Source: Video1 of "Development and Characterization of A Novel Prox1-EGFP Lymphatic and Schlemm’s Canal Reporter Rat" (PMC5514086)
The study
The authors make a transgenic Sprague-Dawley rat carrying a mouse Prox1-EGFP BAC, intended to label lymphatic endothelial cells, and try it out in anatomical, functional and surgical studies of lymphatic vessels.

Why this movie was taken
It is one of the valve tests on vessels taken out of the body, here at low baseline pressure. A collecting lymphatic from the mesentery is cannulated at both ends on micropipettes at 37 °C, so that input and output pressures are set from outside. Calcium-free Krebs buffer is used in these tests to block spontaneous contractions. Output pressure is raised slowly while input pressure is held; the test is repeated three times. Green is EGFP driven by the Prox1 promoter, in the endothelial layer of the wall and in the valve leaflets. Single view, spinning-disk microscope, 488 nm excitation; methods give 30 frames per second. The first and last frames show no clock, scale bar or pressure trace. The match to Video 1 rests on file order and caption.

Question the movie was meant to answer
How do the valve leaflets and vessel wall behave as output pressure is changed at low baseline pressure?

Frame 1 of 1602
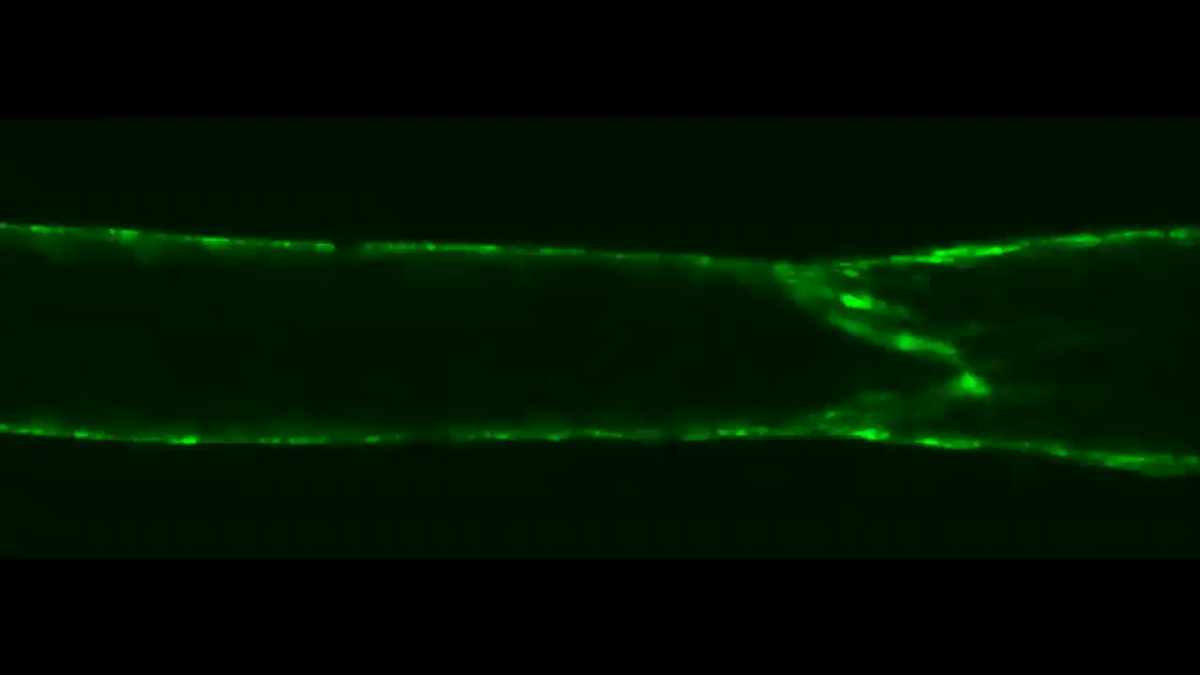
This is one valve unit of a mesenteric collecting lymphatic. Endothelium expressing Prox1-EGFP lines the tube and covers both faces of two thin leaflets, which have a matrix core. The muscle around the endothelium is unlabelled, so its state has to be read from wall movement. If the buffer really is calcium-free it should stay relaxed, and the wall and leaflets would move only passively with pressure; a single frame can't show whether it is.

In the body, muscle contractions push lymph forward through such valves. Forward pressure parts the leaflets, while a higher pressure downstream pushes them together and stops backflow. Lymphatic valves are known to rest open when there is no pressure difference across them (PMC11343601).

The leaflets arise from opposite walls at a slight waist and converge toward the wider segment, so forward flow runs from the narrow tube into that sinus. Their edges seem to meet at a bright tip, off-centre because the upper leaflet spans more of the lumen; the lower one is faint, probably lying partly out of the focal plane. The valve therefore looks closed or nearly so, though one optical section could miss a narrow gap. Without a pressure trace, I can't tell whether the leaflets are moving, at rest, or held by an adverse pressure.

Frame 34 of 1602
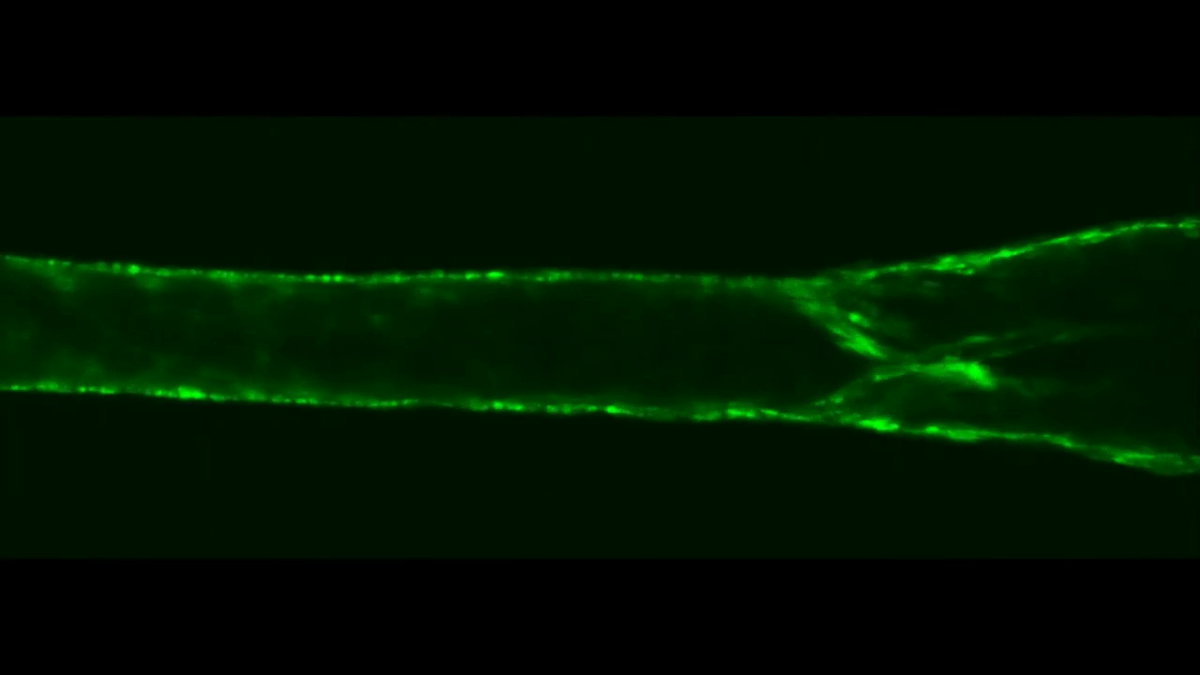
The vessel contracts and then begins to relax. Both segments narrow within about 0.7 s (at 30 frames per second): the upstream tube loses over 40% of its diameter, the sinus less than a fifth. Both then widen again without pause, the sinus first and past its starting width, the tube only slightly and late. A narrowing this fast that reverses by itself fits a phasic twitch of the wall muscle better than a slow output ramp, and would mean the calcium-free block is absent or incomplete. A rapid change in the set pressures remains possible, because no trace is shown and relaxed lymphatic walls are known to be very compliant at low pressure.

As the waist shrinks, the leaflets fold together along a longer line instead of meeting only near the tip, probably because they now have spare length for a narrower lumen. EGFP-labelled endothelium crowds along the shortened wall. The leaflets stay apposed as the sinus refills, so the closed valve is probably shielding the upstream tube from the higher downstream pressure. With the leaflets shut in this plane, much of the fluid squeezed from the tube probably leaves backward into the input pipette, although a forward opening outside the plane would be missed.

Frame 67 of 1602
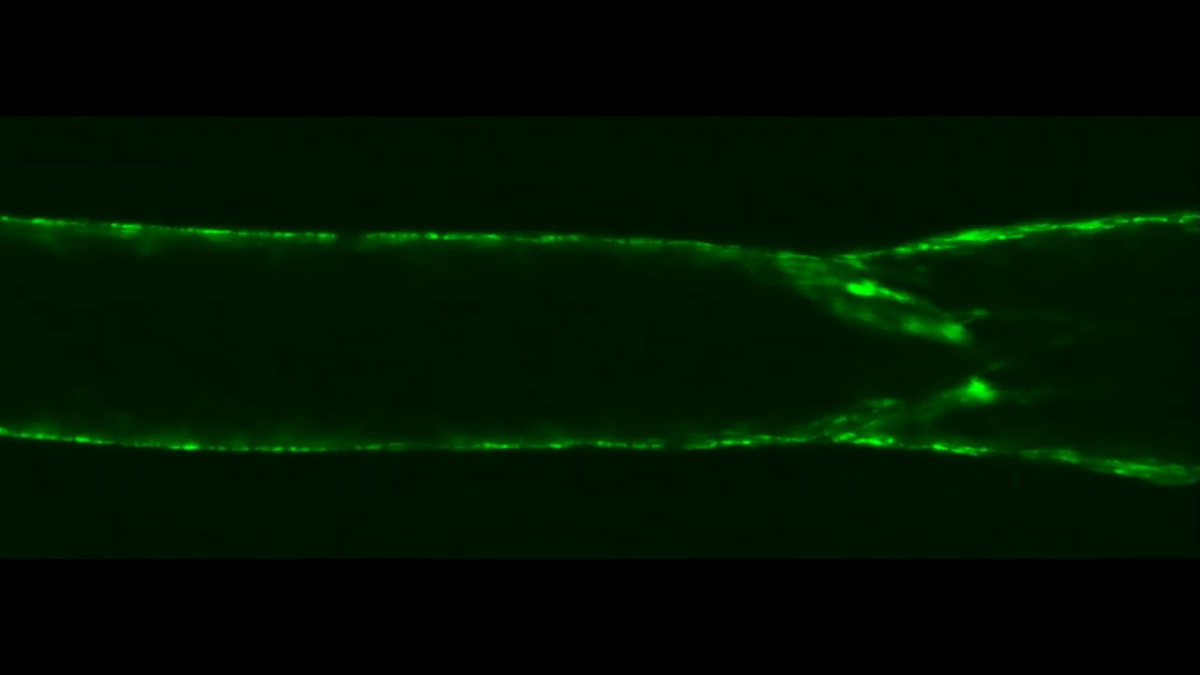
The valve opens forward as the relaxing tube refills, so pressure on the input side has probably caught up with or passed pressure in the sinus. The tube widens by more than half, while the sinus grows by only about a tenth. Most of this refilling happens while the leaflets still touch: their contact shortens toward the free edges, which part only when the tube has regained about nine-tenths of its full width. The gap then measures roughly a seventh of the tube width between the leaflet edges, or a quarter between their bright tips. The leaflets still point downstream, with no sign of prolapse. The widening waist probably helps by drawing their bases apart.

Because the tube refills before a gap appears, fluid more likely enters from the input pipette than back through the valve, although a leak outside this plane is possible. Tube, sinus and leaflets then settle, suggesting balanced pressures; lymphatic valves are known to rest open without an adverse pressure difference (PMC11343601). Narrowing, relaxation, late valve opening and rest make one complete pump cycle, with the valve shut through the contraction and open in the pause.

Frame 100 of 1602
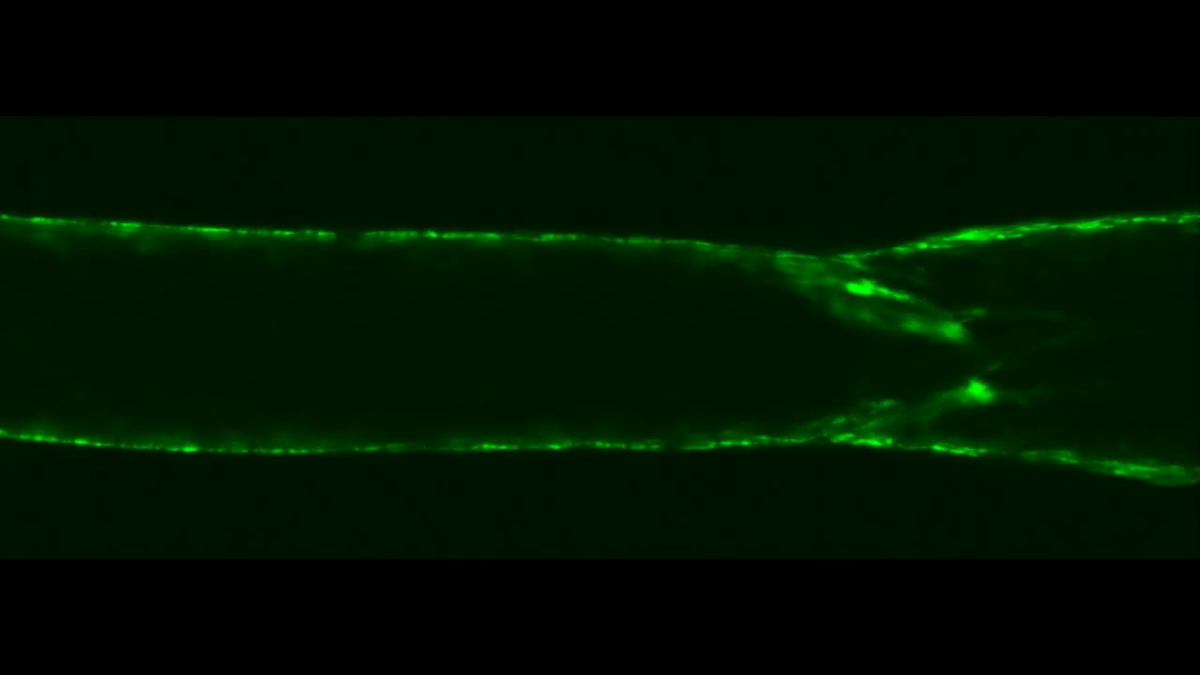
The valve holds open and the vessel sits at a near-steady state, so it is resting between contractions with the pressures at the two ends probably close to balanced. Both leaflets keep their angle and the gap between their free edges, and the sinus keeps its width. The upstream tube widens by only 1–2%, mostly through a slight outward drift of one wall, which could be the last of the refilling or slow viscoelastic creep of the relaxed wall.

The leaflets show no flutter, and the wall no contraction in this second. A pause this short doesn't show that the muscle is blocked, since one contraction seems to have just ended. A steady open gap doesn't by itself show forward flow, since these leaflets could stay apart at equal pressures and no tracer marks the fluid. This state gives a baseline for judging later closure.

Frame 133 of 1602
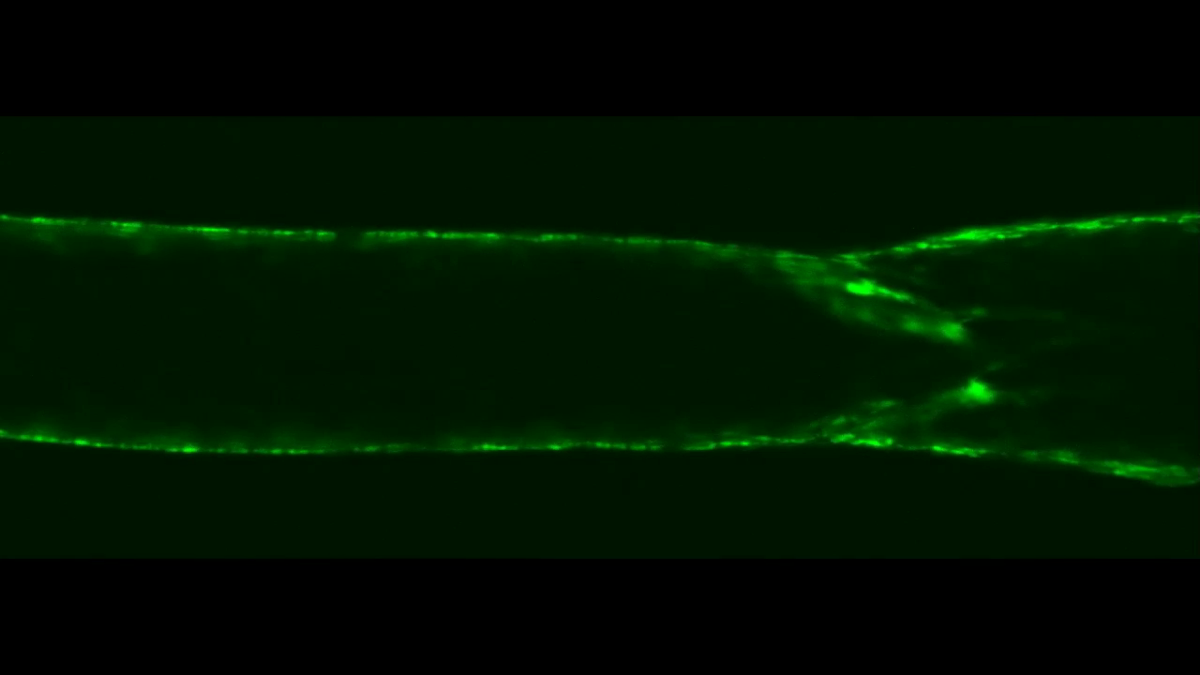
The valve stays open and the vessel holds its shape, so the pressure difference across the leaflets is probably still too small, or too steady, to move them. The free edges keep the same gap, both leaflets keep their angle, and the tube and sinus hold their widths to within frame-to-frame flicker.

The slight widening of the upstream tube in the last interval has levelled off, which fits the tail of refilling a little better than continuing wall creep, though creep this small could be missed over about a second (if the video runs at the recorded 30 frames per second). The relaxed vessel therefore looks close to mechanical equilibrium. A very slow rise in output pressure can't be excluded, but so far neither the compliant sinus wall nor the leaflets show a response to one.

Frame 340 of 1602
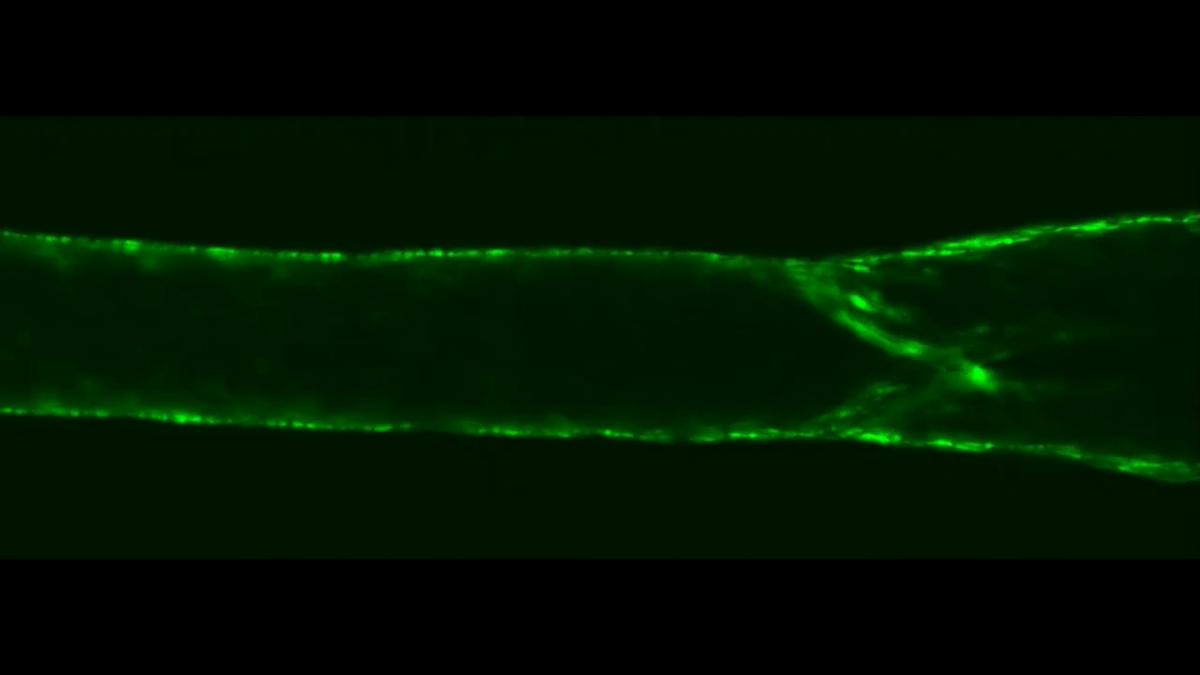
The vessel is beating rhythmically, and phasic contraction of the wall muscle explains this better than changes in the set pressures. Two contractions fall in this interval, about 4.4 s apart at 30 frames per second, unlike a slow ramp repeated three times. In each, the tube suddenly narrows to about half its width while the sinus narrows by just over a quarter, and both then refill. Open rests return to the same width and leaflet gap as before. Contraction would mean the calcium-free block is incomplete or absent, though pressure cycling can't be excluded.

The sinus reaches half its narrowing about 0.1 s before the tube, so contraction probably spreads from downstream to upstream; rat mesenteric lymphatics are known to favour that direction at equal end pressures (PMC12148206). This order would raise pressure behind the leaflets first, and they fold shut while the tube still has three-quarters or more of its width. No forward opening appears in this plane while the vessel is narrow.

The sinus also relaxes first. By now it has nearly recovered while the tube is at about four-fifths of its resting width. The leaflets still touch near their edges, probably until tube refilling parts them. No output ramp is evident yet.

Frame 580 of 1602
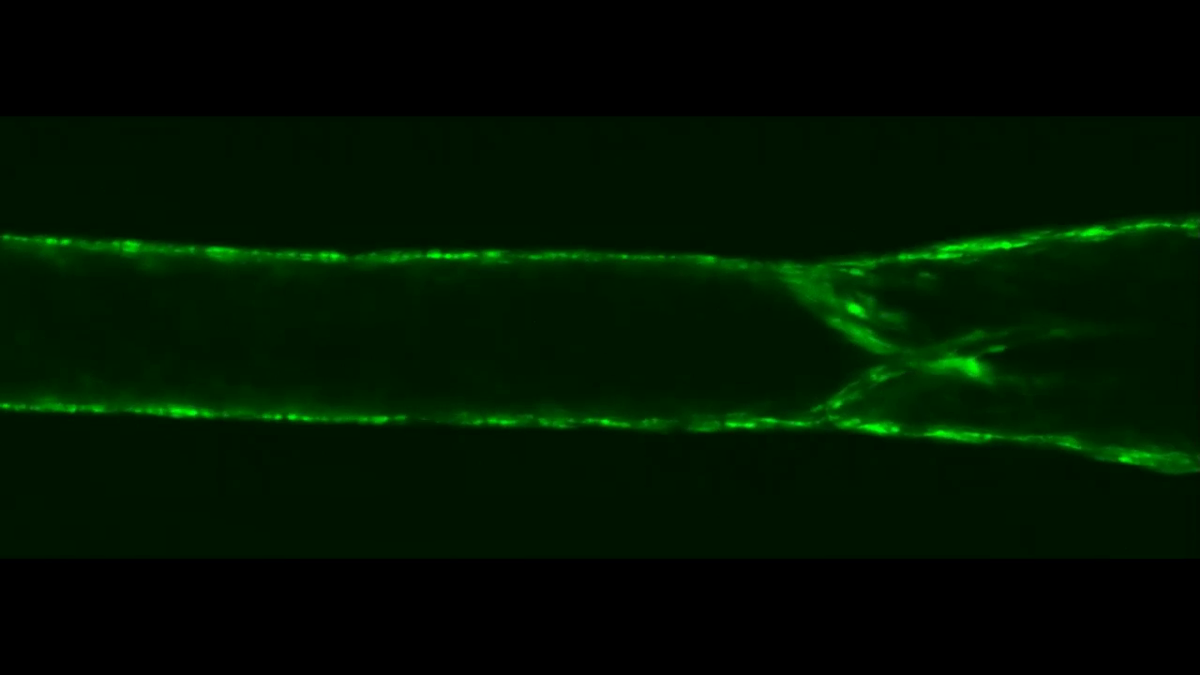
The vessel keeps pumping, with two more contractions 4.3 and 3.6 s after the ones before, and the second ends differently. Each starts from the usual open rest. The sinus starts narrowing slightly ahead of the tube and the leaflet edges meet, so downstream contraction probably raises pressure behind the leaflets first. Both segments then narrow sharply and the leaflets fold along a longer contact.

In the second contraction the leaflets spring apart into a clear gap for about 0.2 s or less, then close again. This comes about 0.3 s after the tube's narrowest point, when the tube has just begun to widen, so the opening isn't the tube squeezing fluid forward at peak contraction. Pressure in the tube must briefly have exceeded that in the sinus, perhaps because downstream pressure dipped. The earlier contractions show no such opening, and the sinus then refills about 0.3 s later than in the previous one. I suspect a change in pressure at one or both ends, but no trace confirms it.

By now the sinus has nearly refilled, the tube is about three-quarters of its resting width, and the leaflets touch again, which should block backflow while the tube refills from the input side.

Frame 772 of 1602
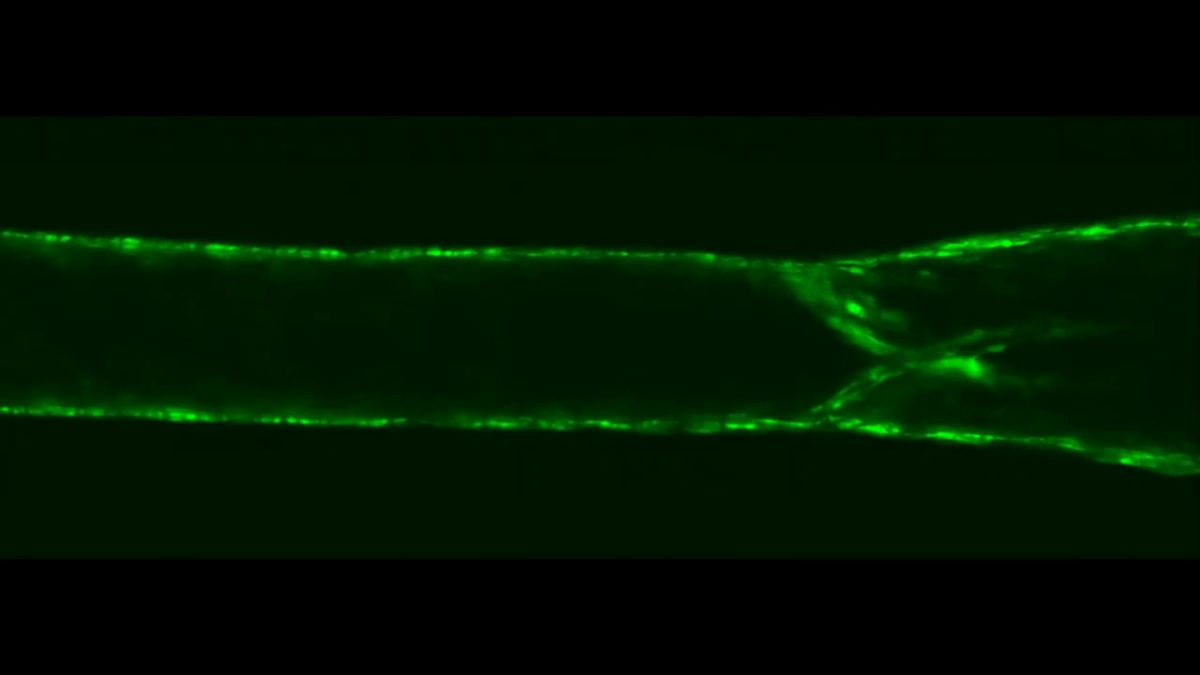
The valve's resting state changes: after this refill the leaflets stay apposed instead of parting, so pressure in the sinus now probably exceeds pressure in the tube between contractions. The closed rest lasts about 3 s, and both segments rest narrower than in earlier pauses, the tube by about 6% and the sinus by about 4%. Raised output at fixed input should widen the sinus, so the pattern fits better if pressure fell at both ends, and further on the input side. Stronger muscle tone could add to it; no trace separates these. Adverse differences below 0.3 cmH2O are known to close lymphatic valves in small-diameter vessels (PMC11343601).

The muscle still fires. From the flat rest the tube narrows to about 44% of its width in less than a second, a little further than before, and has now regained about 85%. The pause before this contraction is the longest so far, about 6.1 s from the previous one. EGFP-labelled endothelium crowds along the wall and leaflets as they shorten and fold.

The leaflets stay folded together through the narrow phase, although the crowding could hide a small gap. The sinus again refills ahead of the tube behind apposed leaflets, consistent with the valve limiting backflow.

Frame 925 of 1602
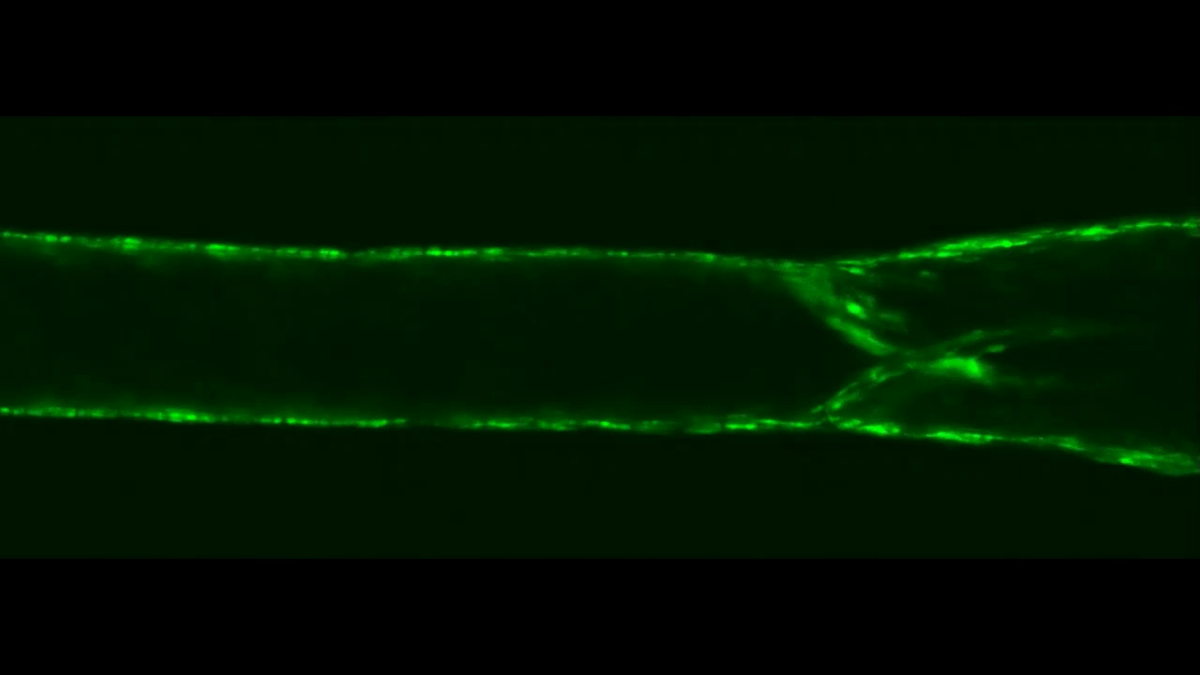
The vessel completes one more beat and returns to the same refilling state, so its pumping is steady with the valve still closed at rest. The tube and sinus regain the widths of the previous cycle, both below those of the earlier open rests, and the sinus isn't distended.

In between, the vessel rests full for at least 1.7 s with the leaflets apposed. As refilling levels off, their contact draws toward the free edges without parting, so a small adverse pressure probably persists through the pause. The sinus then gets nearly two-thirds through its narrowing while the tube is only about a third through, and the leaflets press together along a longer line. This supports downstream wall muscle contracting first and raising pressure behind the valve. The tube next falls to just under half its width, which would displace nearly four-fifths of its local volume if it stays round. The crowded leaflets at that point don't show whether they open for ejection; if they stay shut, the fluid must leave backward into the input pipette.

This beat starts about 5.2 s after the last, against 3.6–4.4 s while the valve rested open. A lower filling pressure could slow the muscle pacemaker this way, without excluding imposed cycling.

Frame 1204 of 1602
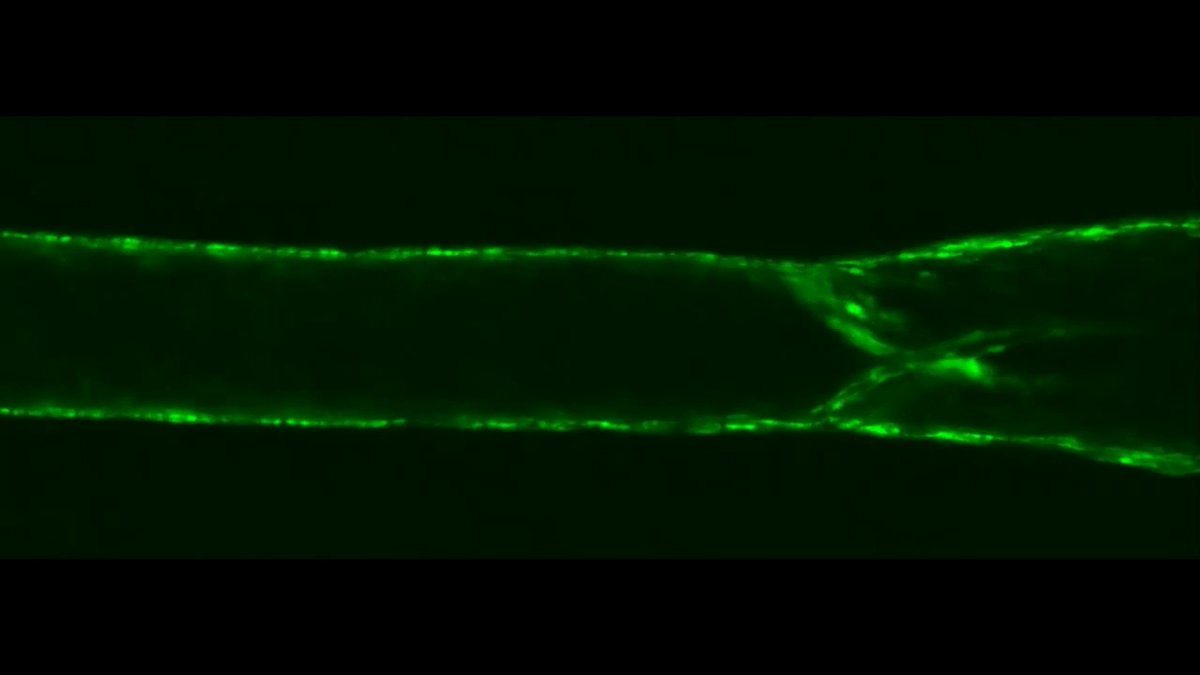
The vessel keeps pumping with the valve closed at rest. Two contractions fit into these 9.3 s, 4.7 and 4.6 s after the ones before, and the tube and sinus refill to about the same widths, with the leaflets again touching at one point.

The latest beat repeats the earlier order. After at least 1.6 s at rest with the leaflets apposed, the sinus narrows ahead of the tube and the leaflets press together along a longer line, then return to a short contact as the vessel refills. Around peak narrowing, at just under half the resting width, endothelial EGFP haze also appears across the lumen. This is probably because the near and far walls move toward the focal plane, which suggests the tube narrows all round as circular muscle shortens. Whether the valve opens for ejection remains unclear.

By about 40 s the closed rest has persisted for four pauses without sinus distension. A steady adverse pressure explains it better than a slow output ramp, which should progressively change the wall or leaflets. The regular beats make this look like spontaneous pumping under altered end pressures and not a passive calcium-free closure test, though pressure cycling isn't excluded.

